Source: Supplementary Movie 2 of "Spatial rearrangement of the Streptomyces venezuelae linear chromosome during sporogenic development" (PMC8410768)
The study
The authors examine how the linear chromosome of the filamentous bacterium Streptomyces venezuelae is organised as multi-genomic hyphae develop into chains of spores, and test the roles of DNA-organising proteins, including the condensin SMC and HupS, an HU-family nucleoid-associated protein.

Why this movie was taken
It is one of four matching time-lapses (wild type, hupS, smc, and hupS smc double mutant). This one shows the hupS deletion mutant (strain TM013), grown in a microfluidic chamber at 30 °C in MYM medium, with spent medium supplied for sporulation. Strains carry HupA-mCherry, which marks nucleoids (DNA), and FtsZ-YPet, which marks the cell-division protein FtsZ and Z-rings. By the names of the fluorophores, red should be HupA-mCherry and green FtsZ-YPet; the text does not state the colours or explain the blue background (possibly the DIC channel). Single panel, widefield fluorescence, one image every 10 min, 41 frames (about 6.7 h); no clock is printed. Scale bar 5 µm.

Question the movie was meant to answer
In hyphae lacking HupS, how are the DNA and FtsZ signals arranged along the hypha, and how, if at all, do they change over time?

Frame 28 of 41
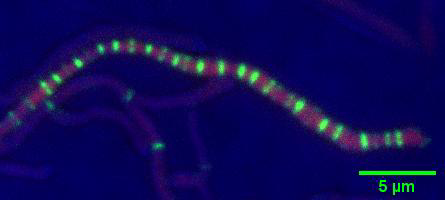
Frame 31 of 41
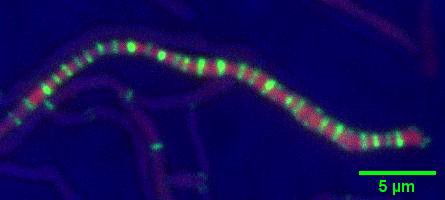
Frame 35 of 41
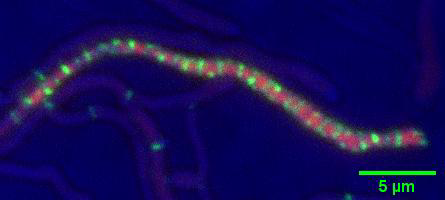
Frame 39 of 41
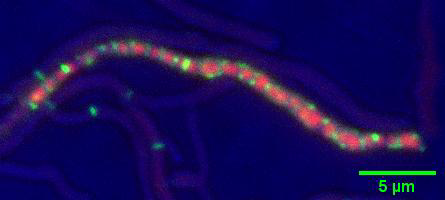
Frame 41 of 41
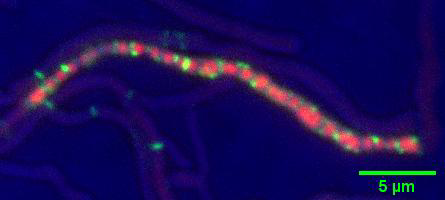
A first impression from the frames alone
The first rung to flare with FtsZ appears to be the one that later fails. Seen: in frame 25 one FtsZ-YPet focus is much brighter than the rest of the still faint ladder. It lies at, or within a few tenths of a µm of, the middle rung of the later wide interval. By frame 26 that rung is weak paired spots again, while the next rung about 1 µm toward the base becomes the bright one (frames 26-28). The middle rung never fills into a bar, and the largest HupA-mCherry block occupies the interval by frames 37-41. Inference: sites may compete for FtsZ, and an early lead can be lost to a neighbour. Early accumulation would then not predict success, and an abortive flare could mark a poorly stabilised site. This refines the notes, which only say the middle rung stayed weak.

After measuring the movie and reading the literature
A brief FtsZ flash at a failed site
In one bacterial filament lacking HupS, the division protein FtsZ flashed brightly in a single image at the one spot that later never formed a strong division ring, but of eight such early flashes counted at ring sites across the movies only this one was followed by clear failure, so the flash alone does not mark failure.

The tests that would settle this claim, 1-min imaging with a septum marker across many hyphae, cannot be run on these files. What can be counted speaks mostly against it: of eight early single-frame FtsZ flares lying on rungs in six hyphae, one was followed by a failed rung, two by weak rungs and five by rungs at or above their hypha's median.

When a Streptomyces hypha becomes a spore chain, FtsZ forms weak foci and arcs, then a ladder of rings that mark the septa. The pixel observation is largely right. In frame 25 a one-sided FtsZ-YPet focus is 3.7 and 2.7 times brighter than the same place in the frames before and after. It sits at 19.31 µm on the straightened hypha, exactly on the later weak rung and about 1 µm from the successful rungs on either side. Residual drift is at most 0.07 µm, and the spot is optically blurred and unsaturated. That rung ends last of 26, under the brightest DNA block. Septum failure is inferred.

Two parts do not hold. The flare was the largest in this hypha, not the first: foci in frames 23 and 24 lie on or near rungs that later rank seventh and fifth of 26. And the basal neighbour was not a special winner: a rung 17 µm away gained more, and ten others gained more than half as much. The local loss and gain do match in size, so competition is not excluded, but 10-min sampling shows no transfer.

The best reading is ordinary flicker that coincided with a failing site. The strongest flare counted, in wild type, preceded an ordinary ring. Brightness at frame 25 has no significant relation to later ring strength (rho 0.20, p 0.34), nor has local HupA signal. An accidental hit on the worst rung has a chance near 11%, for a case chosen after the fact. Against this reading, the four one-sided flares most like this one preceded one strong, two weak and one failed rung. That is too few to decide.

The source paper prints what appears to be this hypha in Fig. 2C and Supplementary Fig. 7C, with the wide interval visible but the flare between its time points. Its ring analysis kept only rings lasting over 90 min. Sequential foci before ring closure, failed ladder sites in sepH, ring loss in dynAB and loose rings in sepX dynB are known. In the searches made I found no report linking early flares to later failure; one event does not establish such a link.

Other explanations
1. The flare marks a poorly stabilised or DNA-obstructed site (about 18%). FOR: 1 of 1 clearly failed rung in hupS had a flare; raw HupA there ranks 1st of 26 in frames 22-25; 3 of 4 one-sided on-site flares precede weak or failed rungs. AGAINST: 5 of 8 on-site flares precede normal or strong rungs; relative HupA in frames 22-25 does not predict ring strength (rho 0.17 to -0.07, p > 0.4); the other failed or weak sites have no such strong flare; and in the double mutant the bulge without a proper ring had no qualifying flare. 2. Competition with the basal neighbour (about 12%). FOR: local excess falls by 21.5 at 19.31 and rises by 22.2 at 18.26. AGAINST: the five-rung local excess rises from 84 to 107 and gains of 17-34 occur along the whole ladder; 10-min sampling cannot show transfer. 3. Geometry: a focus turning round the hypha or through the focal plane (about 8%). FOR: single plane, one-sided. AGAINST: neighbours do not change focus. 4. Artefact or mis-mapping (about 2%): drift, blur and saturation checks exclude it.

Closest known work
Nearest: PMC7968930 (SepH, opened in passages): S. venezuelae FtsZ-YPet kymographs; gaps in sepH ladders show no discrete FtsZ signal, and it cites Schlimpert et al. 2017 for dynAB, where assembled rings destabilise and septation fails. Same: failed ladder sites and loss of FtsZ after accumulation. Differs: here a one-sided focus is lost before a ring exists, in a hupS strain. What is left as new is only this single event. PMC8748795 (SepX, opened in passages): slower, fainter, less confined rings; migrating and spiral FtsZ in sepX dynB. PMC2625393 (opened in passages): several sequential FtsZ foci at the septal plane before ring completion in S. coelicolor, matching the one-sided early focus; fate not tracked. PMC4852455 (ParAB, opened in passages): ring assembly affected by ParB or unsegregated DNA; averages. PMC8410768 (source, opened in passages). Schlimpert 2017 itself was not reachable (the id tried was from memory).

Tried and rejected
Mis-mapping by drift or late elongation: rejected. Hot pixel, saturation, channel bleed: rejected. Flare as first in the ladder: rejected. Early contrast predicting late contrast: in hupS rho is between -0.18 and 0.31 for frames 20-27, none significant where tested (frames 23-27); in wild type it rises from 0.04 at frame 31 to 0.5-0.8 once the ladder exists, so early accumulation does become informative there; in smcA and smcB it goes from negative to strongly positive, partly while hyphae still shift. HupA density as predictor: null. The first wild-type trace had a wrong loop and was redrawn. The first detector also returned noise and neighbouring-hypha hits; a check is the stricter count, still with thresholds chosen after the fact and only 10 events.

